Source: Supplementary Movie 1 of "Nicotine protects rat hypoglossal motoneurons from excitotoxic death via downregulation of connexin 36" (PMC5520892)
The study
The authors use brainstem slices from neonatal Wistar rats (postnatal days 1–6) as a model of excitotoxic stress. They block glutamate uptake with TBOA and test how nicotine, or the gap junction blocker carbenoxolone, affects hypoglossal motoneurons.

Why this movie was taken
It is the TBOA-alone condition; two companion movies show nicotine + TBOA and carbenoxolone + TBOA. A 270 µm slice containing the nucleus hypoglossus was loaded with the calcium dye Fluo-3 AM (brighter when calcium rises) and imaged by widefield fluorescence with a 40x objective, 150 ms exposure. It is a single greyscale panel with black side borders. The first frame has no label; the last reads "TBOA [50 microM]", so the drug probably goes on during the movie, but the exact moment is not stated. For analysis, motoneurons were recognised by a cell body wider than 20 µm. Recordings in the study lasted 10 min; frame interval, playback speed and scale of this file are not given.

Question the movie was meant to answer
Does intracellular calcium in the cells of the hypoglossal nucleus change with TBOA, and if so, in which cells, when, and with what spatial pattern?

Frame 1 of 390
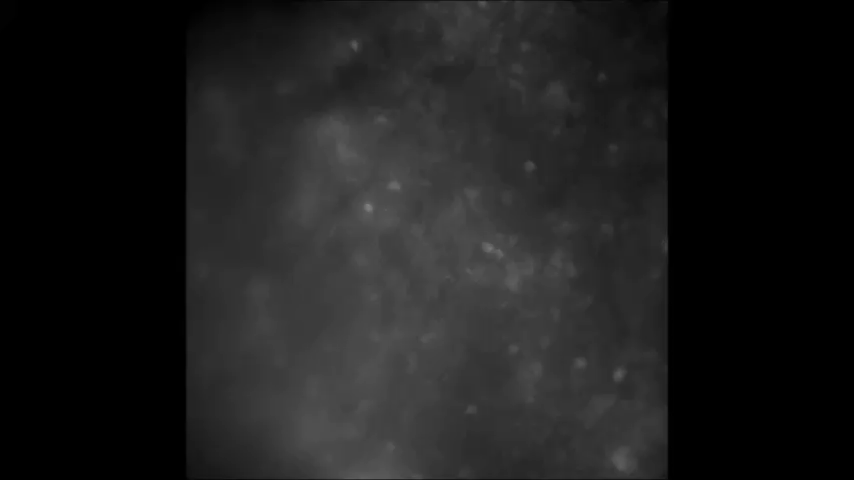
The hypoglossal nucleus holds the motoneurons that drive the tongue, among interneurons and astrocytes. Excitatory inputs release glutamate onto AMPA and NMDA receptors, and transporters, mostly astrocytic, normally clear it quickly, so each calcium rise is brief and pumps and buffers restore the resting level. Hypoglossal motoneurons are known from other work to buffer calcium weakly, and in neonates gap junctions electrically couple some of them. TBOA blocks the transporters, so the experiment asks whether glutamate that lingers outside the cells will raise calcium, and whether it does so cell by cell or in synchrony across a network.

The slice now appears to be at rest: no drug label is present, and Fluo-3 is dim in most cells, as expected when cytosolic calcium is low. A few small, compact cell bodies stand out, along with some broader, fainter ones that could be motoneurons, though without a scale the 20 µm criterion cannot be applied. The small bright cells may be glia or interneurons, cells that loaded more dye, or cells injured by slicing with raised calcium; one frame cannot separate these. The diffuse haze is probably out-of-focus neuropil and deeper cells, so only later changes within each cell will report calcium signalling.

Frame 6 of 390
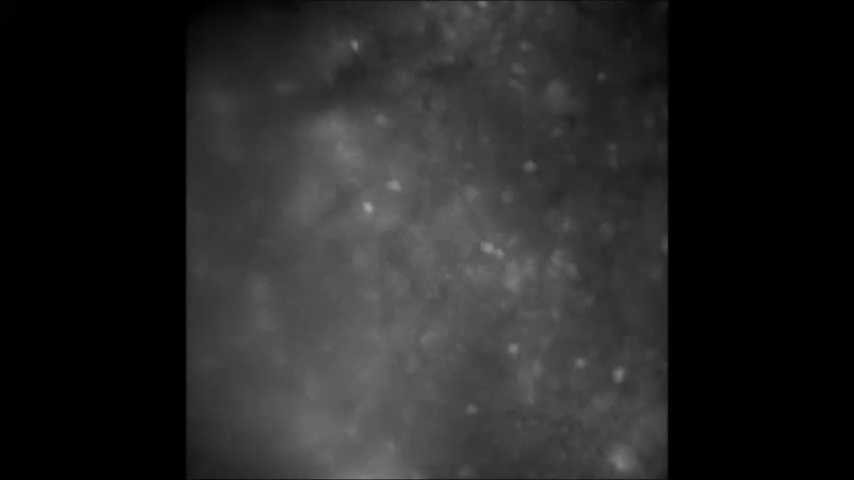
The hypoglossal slice shows no calcium event that can be assigned to particular cells yet. Fluo-3 rises gradually and almost in parallel in the compact bright cells, the broader faint somata and the out-of-focus neuropil between them, and no cell flashes and recovers, nor does a wave pass from one cell to the next. A motoneuron firing a burst would probably brighten against its surroundings as calcium enters through voltage-gated channels and glutamate receptors, then fade as it is pumped out. Here the cells keep roughly the same rank and contrast.

A rise shared by everything could be a slow network-wide calcium increase in dendrites, terminals and astrocyte processes, but a change in lamp output or a movie fade-in would look the same and is at least as likely. With no drug label visible, I would not attribute it to TBOA. If it is physiological, motoneurons and glia should diverge later.

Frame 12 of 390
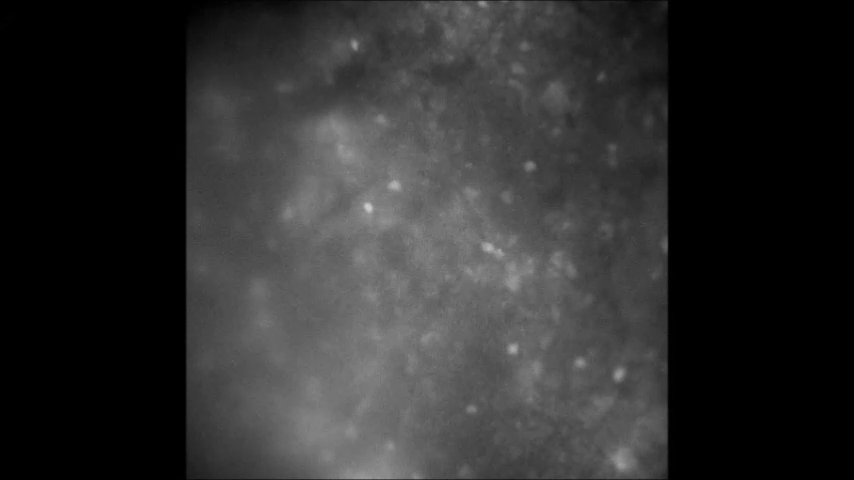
The cells of the hypoglossal nucleus still show no separable calcium response. Fluo-3 keeps climbing smoothly in compact somata, broad faint somata and neuropil alike, and no cell peaks and recovers or passes a rise to a neighbour. Calcium entry through glutamate receptors or voltage-gated channels should differ between motoneurons, interneurons and astrocytes, because they differ in receptors, buffering and pumps. A steady rise that ignores cell type, starts with the movie and has no drug label therefore now looks more like a fade-in or lamp change than a network response.

One possible exception is a small soma at the edge of the hazy cell group, beside the two brightest compact cells. It was barely distinguishable before and now stands out, having emerged gradually rather than flashed. It could be a glial cell or interneuron slowly gaining calcium, but the slice is rendered more sharply overall, so this needs to persist or grow once the background levels off.

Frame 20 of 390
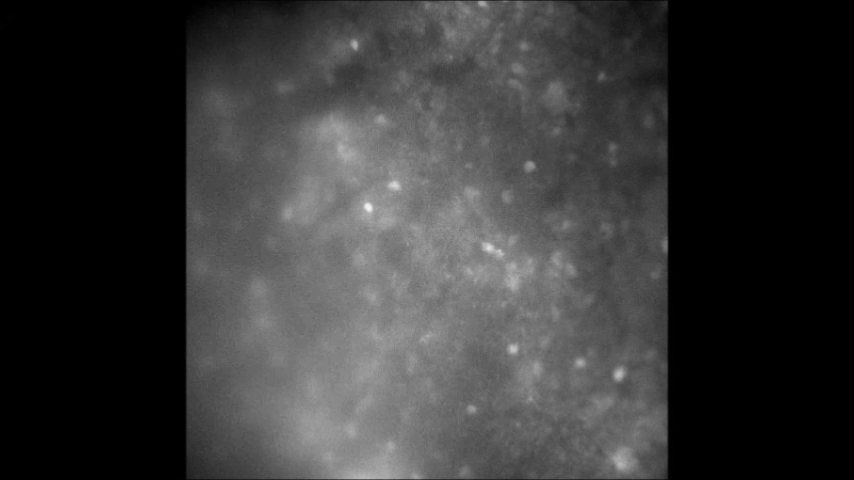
The cells of the hypoglossal nucleus remain without a separable calcium event. Fluo-3 still creeps upward in compact somata, broad faint somata and neuropil together, with only small steps and no flash, recovery or spread from cell to cell. The small soma I flagged earlier persists but does not gain on its surroundings, which weakens the case that it was slowly accumulating calcium.

The neuropil in the middle of the nucleus is a little brighter and its fine texture clearer, leaving a rounded darker patch more visible within it. If real, this could be dendrites, terminals and astrocyte processes gaining some calcium around a poorly loaded or low-calcium soma, but the continuing global brightening would also reveal such contrast. With no drug label visible, the slice is best read as a quiet baseline: glutamate is probably still being cleared, and any spontaneous motoneuron activity is too small or brief to show here.

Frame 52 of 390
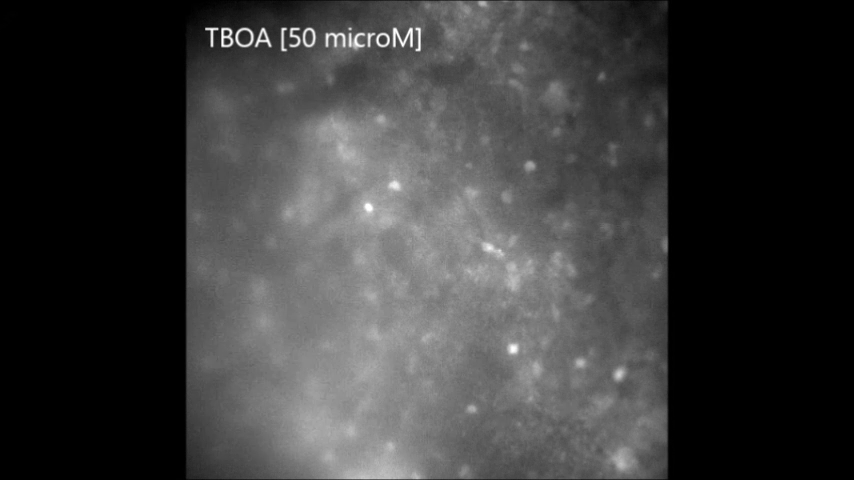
The hypoglossal slice is now marked as being in 50 µM TBOA, from frame 24 on, and its first separable calcium events are confined to single cells. The largest, brightest compact soma of the sparser tissue swells by about a quarter and relaxes, starting at or just before the label. A small soma at the far margin of that tissue then brightens, peaks near frame 41 and returns to baseline by about frame 52, while its neighbours stay steady. As it fades, a compact soma elsewhere in the sparser tissue becomes clearly brighter and is still bright now.

These cells probably admitted calcium through glutamate receptors or voltage-gated channels, or released it from stores; two have already cleared it with pumps, and the third may be at an earlier phase of the same process. All look small for motoneurons, so glia or interneurons are likelier.

The broad somata and neuropil show no shared rise, so TBOA has not visibly synchronised the network. Glutamate may still be building up as the drug penetrates; these isolated events could equally be spontaneous, above all the one that begins with the label itself. The earlier global brightening levels off around frame 30 despite TBOA, which favours an imaging cause.

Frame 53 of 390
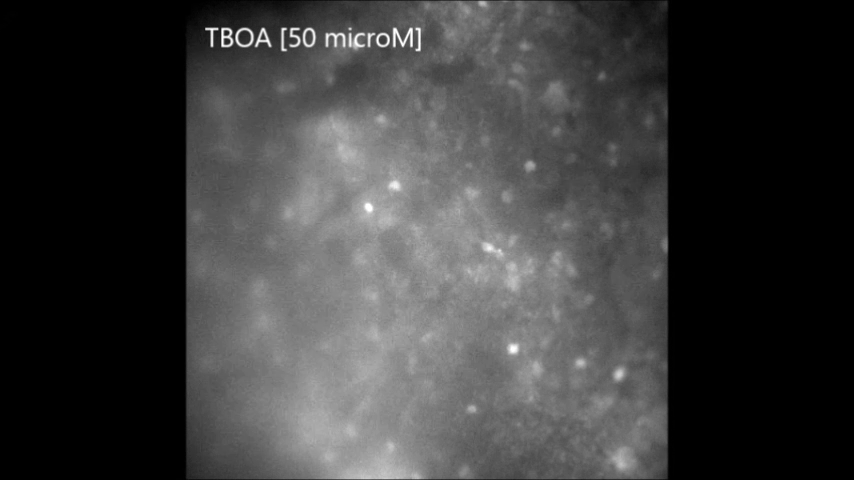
The hypoglossal slice does not visibly change over this single step. The compact soma that brightened after the TBOA label appeared still holds its Fluo-3 signal, and no neighbour has joined it. The hazy cell group and its neuropil differ only by a faint, diffuse shift with no cell outline, no larger than frame-to-frame flicker, so I would not read it as calcium entering motoneurons.

One frame is too short to separate a sustained calcium load from the plateau of a transient that pumps will soon clear. It does show that no fast, shared rise is under way. If TBOA is already in the tissue, lingering glutamate has probably not yet depolarised the motoneurons enough to open calcium channels across the network, or their calcium changes are too small to see through out-of-focus light.

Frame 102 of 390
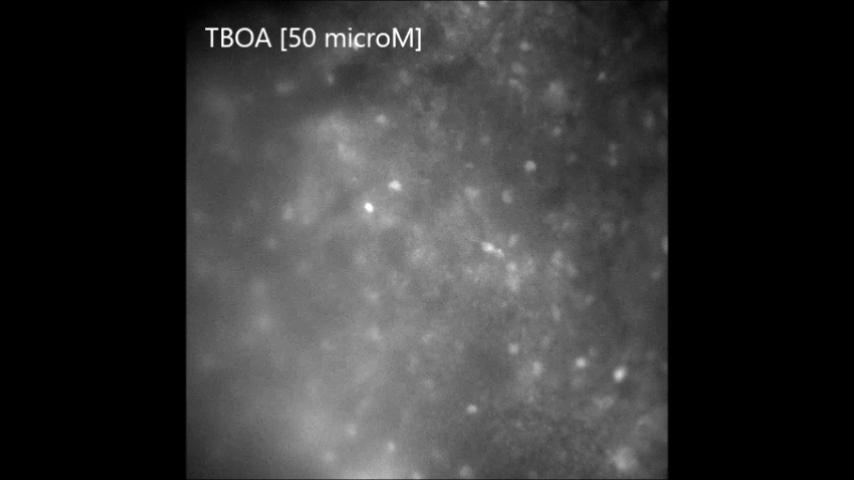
The compact soma that lit up after the TBOA label has now cleared its calcium. Its Fluo-3 signal stays high until about frame 65, then slips steadily until the cell is only a faint spot, while the small bright cells beside it hold their level. This answers the question left open earlier: the rise was a transient, not a lasting overload, so pumps, exchangers or store uptake in this cell still cope.

Meanwhile a small soma beyond the margin of the hazy cell group does the reverse. It gains calcium slowly, more than doubling its contrast by about frame 88, and is only beginning to fade now. Two further small cells show brief or step-like rises, one in the middle of the field near frames 67 and 100, one in the dimmest tissue near frame 90. The events are therefore spread over the whole field, one cell at a time.

Such slow rises and falls suit store release, in an astrocyte or a small neuron, but prolonged receptor-driven entry could look the same, and without a frame interval the speed cannot decide.

No neighbour follows as the first cell recovers, so it passes on no visible wave. The hazy neuropil dims slightly and diffusely, probably through bleaching or lamp drift. With the broad somata still showing no distinct rise, TBOA has not visibly recruited the motoneurons, and these events could still be spontaneous.

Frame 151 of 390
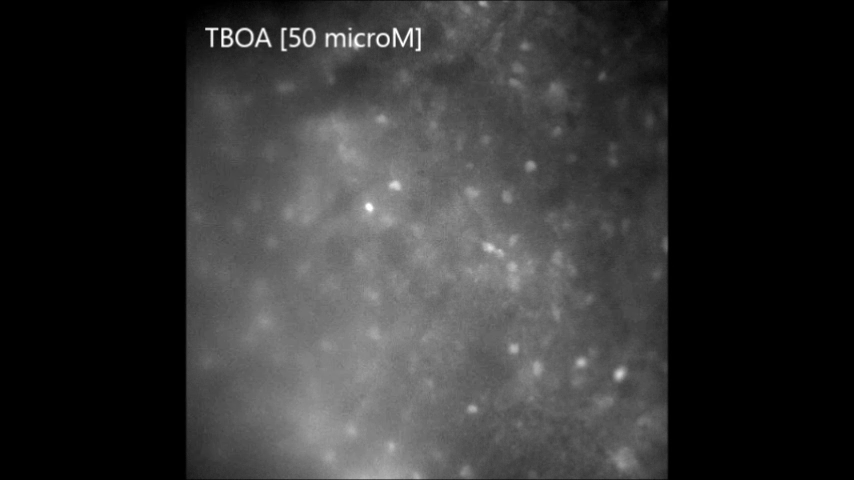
Calcium signalling in the hypoglossal slice stays sparse and unsynchronised despite the TBOA label, with only a few small somata active. One, near the margin of the sparser tissue, roughly doubles its Fluo-3 contrast at about frame 118, holds a short plateau with two small peaks and is mostly back down by frame 150. Another small soma at the other end of the sparser tissue flashes more briefly around frames 130 to 140. They are far apart and out of step, so each cell probably opens its own channels or stores.

Recovery is also visible. The soma that had been loading slowly beyond the hazy cell group returns to its starting level by about frame 125, and a compact soma beside one of the broad, hazy cells loses a smaller amount and stays low. Pumps and exchangers in these cells still restore resting calcium.

The brightest compact cells remain bright throughout, which fits heavy dye loading or lasting high calcium, perhaps after slicing injury, better than ongoing bursts. No broad soma gains calcium. If TBOA has reached the tissue, remaining uptake and diffusion may still be limiting glutamate, or motoneuron activity may be too sparse to detect. A delayed network response remains possible but is not yet visible.

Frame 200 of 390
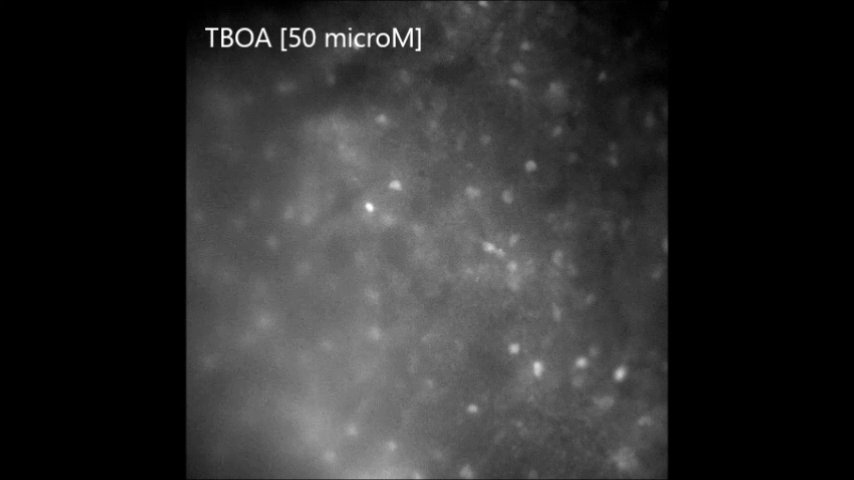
Calcium signalling in the slice now clusters locally: four small cells in the sparser tissue become active in turn. One soma's Fluo-3 signal doubles within a few frames near frame 157, then stays high and declines only slightly. A close neighbour brightens next, peaking near frame 178, and relaxes; it is the same cell that loaded and recovered just after the TBOA label, so it can repeat the cycle. A dim soma on the other side of the first peaks briefly near frame 182 and fades, and a more distant cell peaks near frame 193 and is already dimming.

The order roughly follows distance from the first cell, so this could be a slow spread through diffusing glutamate or ATP, or through astrocytic gap junctions. However, bright cells lying between them do not change clearly, and four events could line up by chance. In the last few frames other small cells, some far outside the cluster, also start to rise, so activity is becoming more frequent as well as local: about 13 cells begin a rise in this interval, against about four in the one before.

The long plateau in the first cell suggests continuing calcium entry or store release that outlasts clearance, whereas the others lower their calcium sooner. The compact somata fit glia or interneurons better than motoneurons; broad somata still show no shared rise. Blocked uptake may be promoting this activity, but causation remains unproven.

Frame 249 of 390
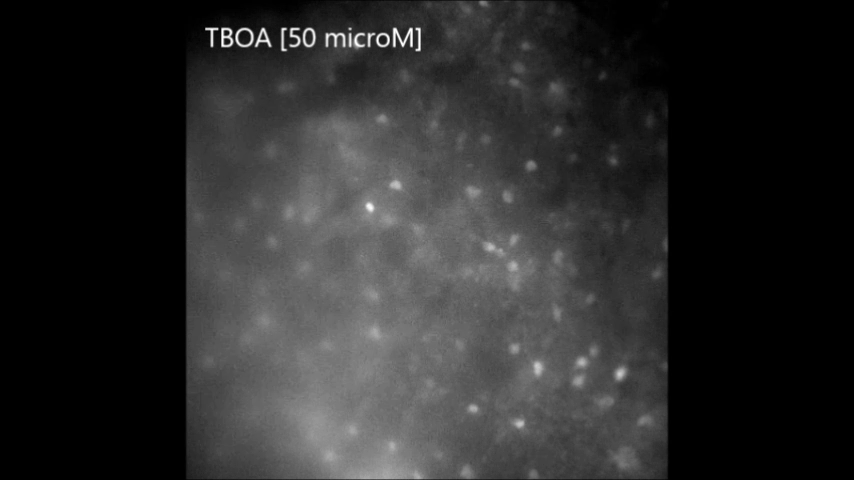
Calcium signalling now spreads from a few cells to many. About 30 small somata begin a Fluo-3 rise in this interval, more than twice as many as in the last, in the sparser tissue, through the middle of the field and, less often, within the hazy cell group. Around ten start within about ten frames at the beginning, far from one another, and others keep joining. Calcium entry or store release is therefore being triggered across the tissue, as would be expected if lingering glutamate had reached an effective level everywhere, although a spontaneous wave of glial activity could look alike.

Each cell keeps its own pattern. One previously inconspicuous soma in the sparser tissue shows a small rise, slips back, then climbs to several times its starting contrast and holds. The dim soma beside a steadily bright cell, active once already, gains calcium again near the end and peaks about frame 246, while its partner hardly changes. The soma that loaded just after the TBOA label relaxes from its second rise. So the tissue shares a period of activity rather than a beat, which fits slow glutamate or astrocytic signalling better than fast electrical synchrony.

The neuropil haze is a few per cent above its falling trend from about frame 205 to 230 in the densest parts, perhaps a small calcium rise in fine processes. The rounded dark patches, possibly large unloaded somata, stay dark, so motoneuron recruitment is still not visible.

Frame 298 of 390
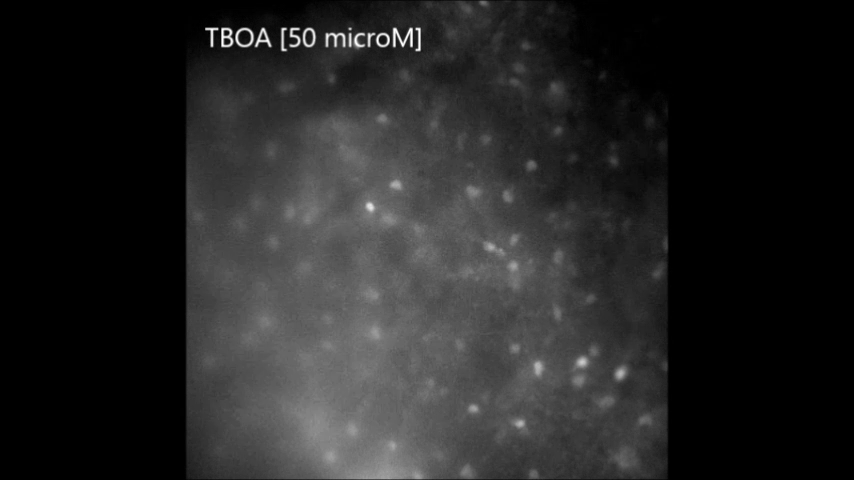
Calcium signalling stays widespread, and several small cells now oscillate rather than fire once. The dim soma of the bright pair loses the signal it had just gained, brightens again near frame 272 and once more near 285, and falls only part of the way back afterwards. Small somata in the upper sparse tissue, the middle of the field and the hazy cell group show two or more peaks of their own. About 15 cells begin a rise here, fewer than in the last interval.

Repeated rises with recovery between them suggest cycles of store release and reuptake, or repeated synaptic drive. In striatal slices slow oscillations driven by store release occur in both astrocytes and probable neurons, even without action potentials (PMC3893197), so the pattern does not identify the cell type.

Other cells have stopped recovering. The soma that climbed in the last interval holds its level, and many that joined then settle above their earlier contrast. At the end the steadily bright partner of the oscillating soma also gains about a third. This could reflect ATP, glutamate or gap-junction signalling, but one pair cannot show coupling.

A broader soma with processes brightens near frame 252 and again near 288, yet the brightening part is no wider than a compact cell, so a small cell lying over it could be responsible. The neuropil dims, probably through bleaching or lamp drift, so rises against this trend are credible. TBOA has still not visibly synchronised the motoneurons.

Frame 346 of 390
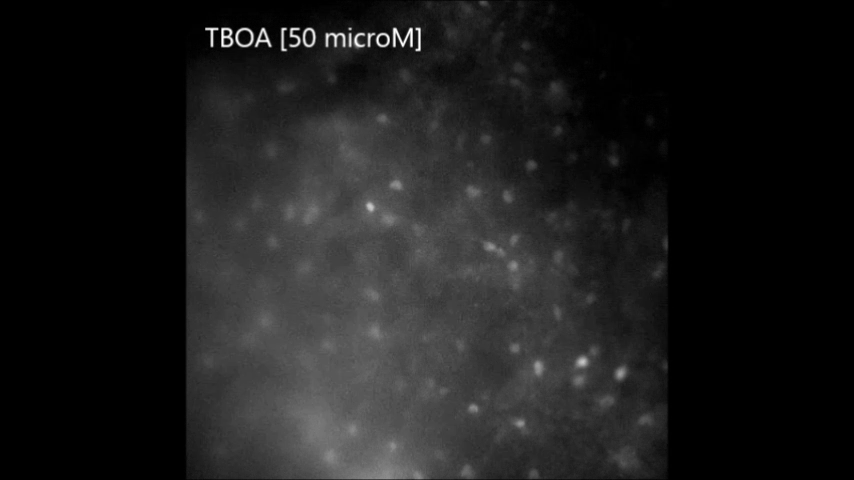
The burst of new calcium activity subsides in this interval, but cells do not all return to rest. About eight somata begin a rise, roughly half as many as before. A fairly broad, blurred soma in the hazy cell group gains calcium from about frame 310 and peaks near frame 340 while its surroundings dim. Its brightening footprint is about 1.4 times as wide as that of the compact cells, so it is the first plausible response in a larger cell. It could be a motoneuron, but without a scale, and with blur adding to its width, that remains a guess.

Several small cells keep oscillating: one within the hazy cell group peaks again near frames 296 and 310, and others in the sparser tissue flash between about 310 and 342. In the bright pair, the partner climbs further until about frame 326 and then holds, while the dim soma makes no clear new peak but stays above the level it had before its oscillations. Together with the soma that climbed earlier and still holds, this suggests that entry or store release now keeps pace with clearance in some cells.

Fluo-3 otherwise falls smoothly in neuropil and most somata together. Bleaching, lamp drift or focus change explains this better than every cell type clearing calcium at once. No beat shared by the broad somata appears, though the decline could hide small, slow increases in motoneurons.

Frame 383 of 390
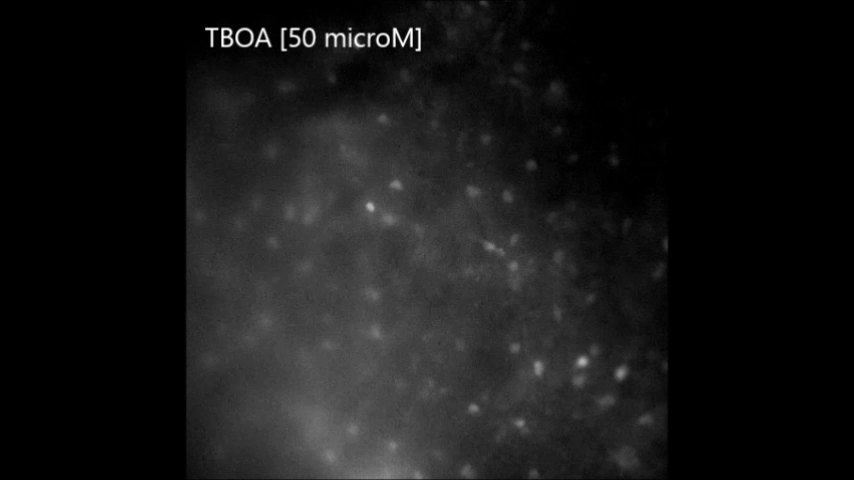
The slice nears the end of the recording with little new calcium activity and no network-wide response to TBOA. The broad soma flagged in the last note now falls back, faster than the tissue around it, to about two thirds of its peak by frame 363. A rise followed by a fall of its own is easier to explain as a calcium transient being cleared by pumps and stores than as a focus shift, which makes a response in this larger cell a little more credible, though it is still one cell of unknown type.

Only small cells are otherwise active: one in the sparser tissue peaks once more near frame 362, and a faint one near its edge gives a weak pulse near frame 377. The bright pair and the soma that climbed earlier keep their rank and fade only as quiet cells do, so the calcium they gained neither clears nor escalates. The elongated cell with a short process, near the middle, also dims at the common rate, so it shows no calcium change of its own.

The shared dimming still fits bleaching or lamp drift best. It has driven the dimmest corner of the tissue down to the black level of the display, so silence there says nothing about calcium. Synchronous motoneuron loading is not visible, but weak or slow rises could be masked.

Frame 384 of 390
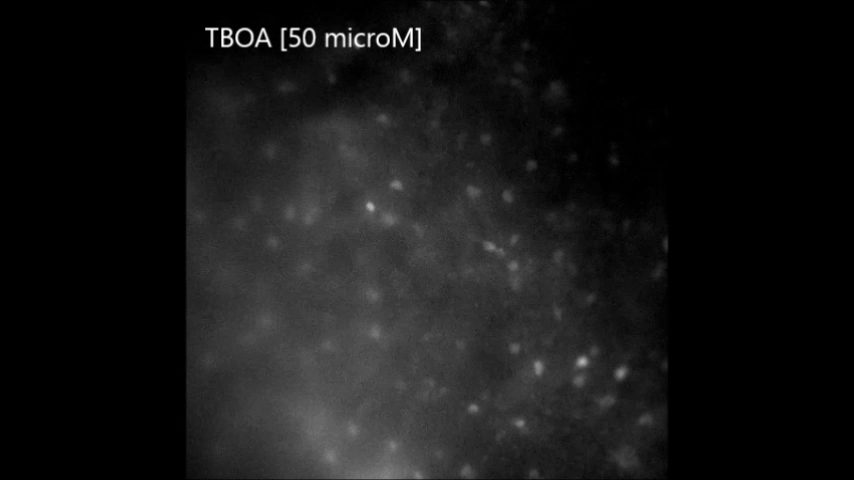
The hypoglossal slice shows no new calcium event over this single step. Compact somata, broad hazy somata and neuropil all lose about 3% of their Fluo-3 signal together and keep their rank, and no cell flashes, recovers or recruits a neighbour. Pumps in motoneurons, interneurons and astrocytes would hardly lower calcium in such unison, so a small lamp, fade-out or compression step is likelier than clearance.

The brightest cells of the sparser tissue remain bright, including the pair whose partner gained calcium late, so their load, if it is calcium rather than heavy dye, is not visibly resolving. With TBOA labelled as present, a fast synchronous discharge is not visible here, though one frame cannot exclude slow loading of motoneurons.

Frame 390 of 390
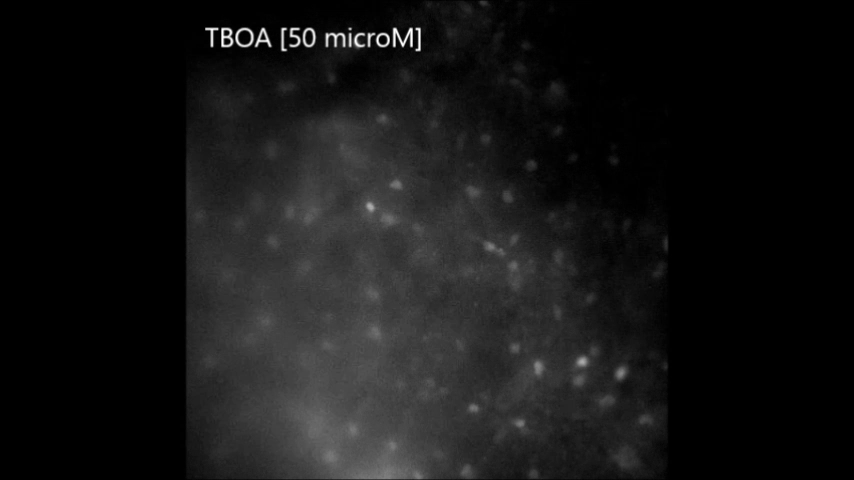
The hypoglossal slice ends without a new calcium event. Compact somata, broad hazy somata and neuropil keep their rank while Fluo-3 dims by about 5% in all of them, which again fits bleaching or lamp drift better than clearance. The brightest compact cells neither recover nor escalate, so lasting calcium load and heavy dye loading remain inseparable in those that were bright from the start.

Across the movie, activity under the TBOA label goes through phases. At first single small somata rise and recover, far apart. From about frame 195 to 265 the rate of new rises is about five times higher and cells across the field take part. The rate then falls, and many of the recruited cells stay above their earlier level long after the surge, allowing for the shared dimming. So pumps and stores restored calcium early on, but later the balance seems to shift towards maintained entry or release.

Synchronised bursting of some motoneurons under TBOA has been described in this preparation. Here the cells share a period of activity, with only weak timing in common, and most responders are compact, so glia and interneurons are likelier than motoneurons. Motoneurons may lie deep in the haze, load poorly, or change too little to see. The late start fits slow build-up of glutamate, but too little baseline was recorded to credit TBOA with it.

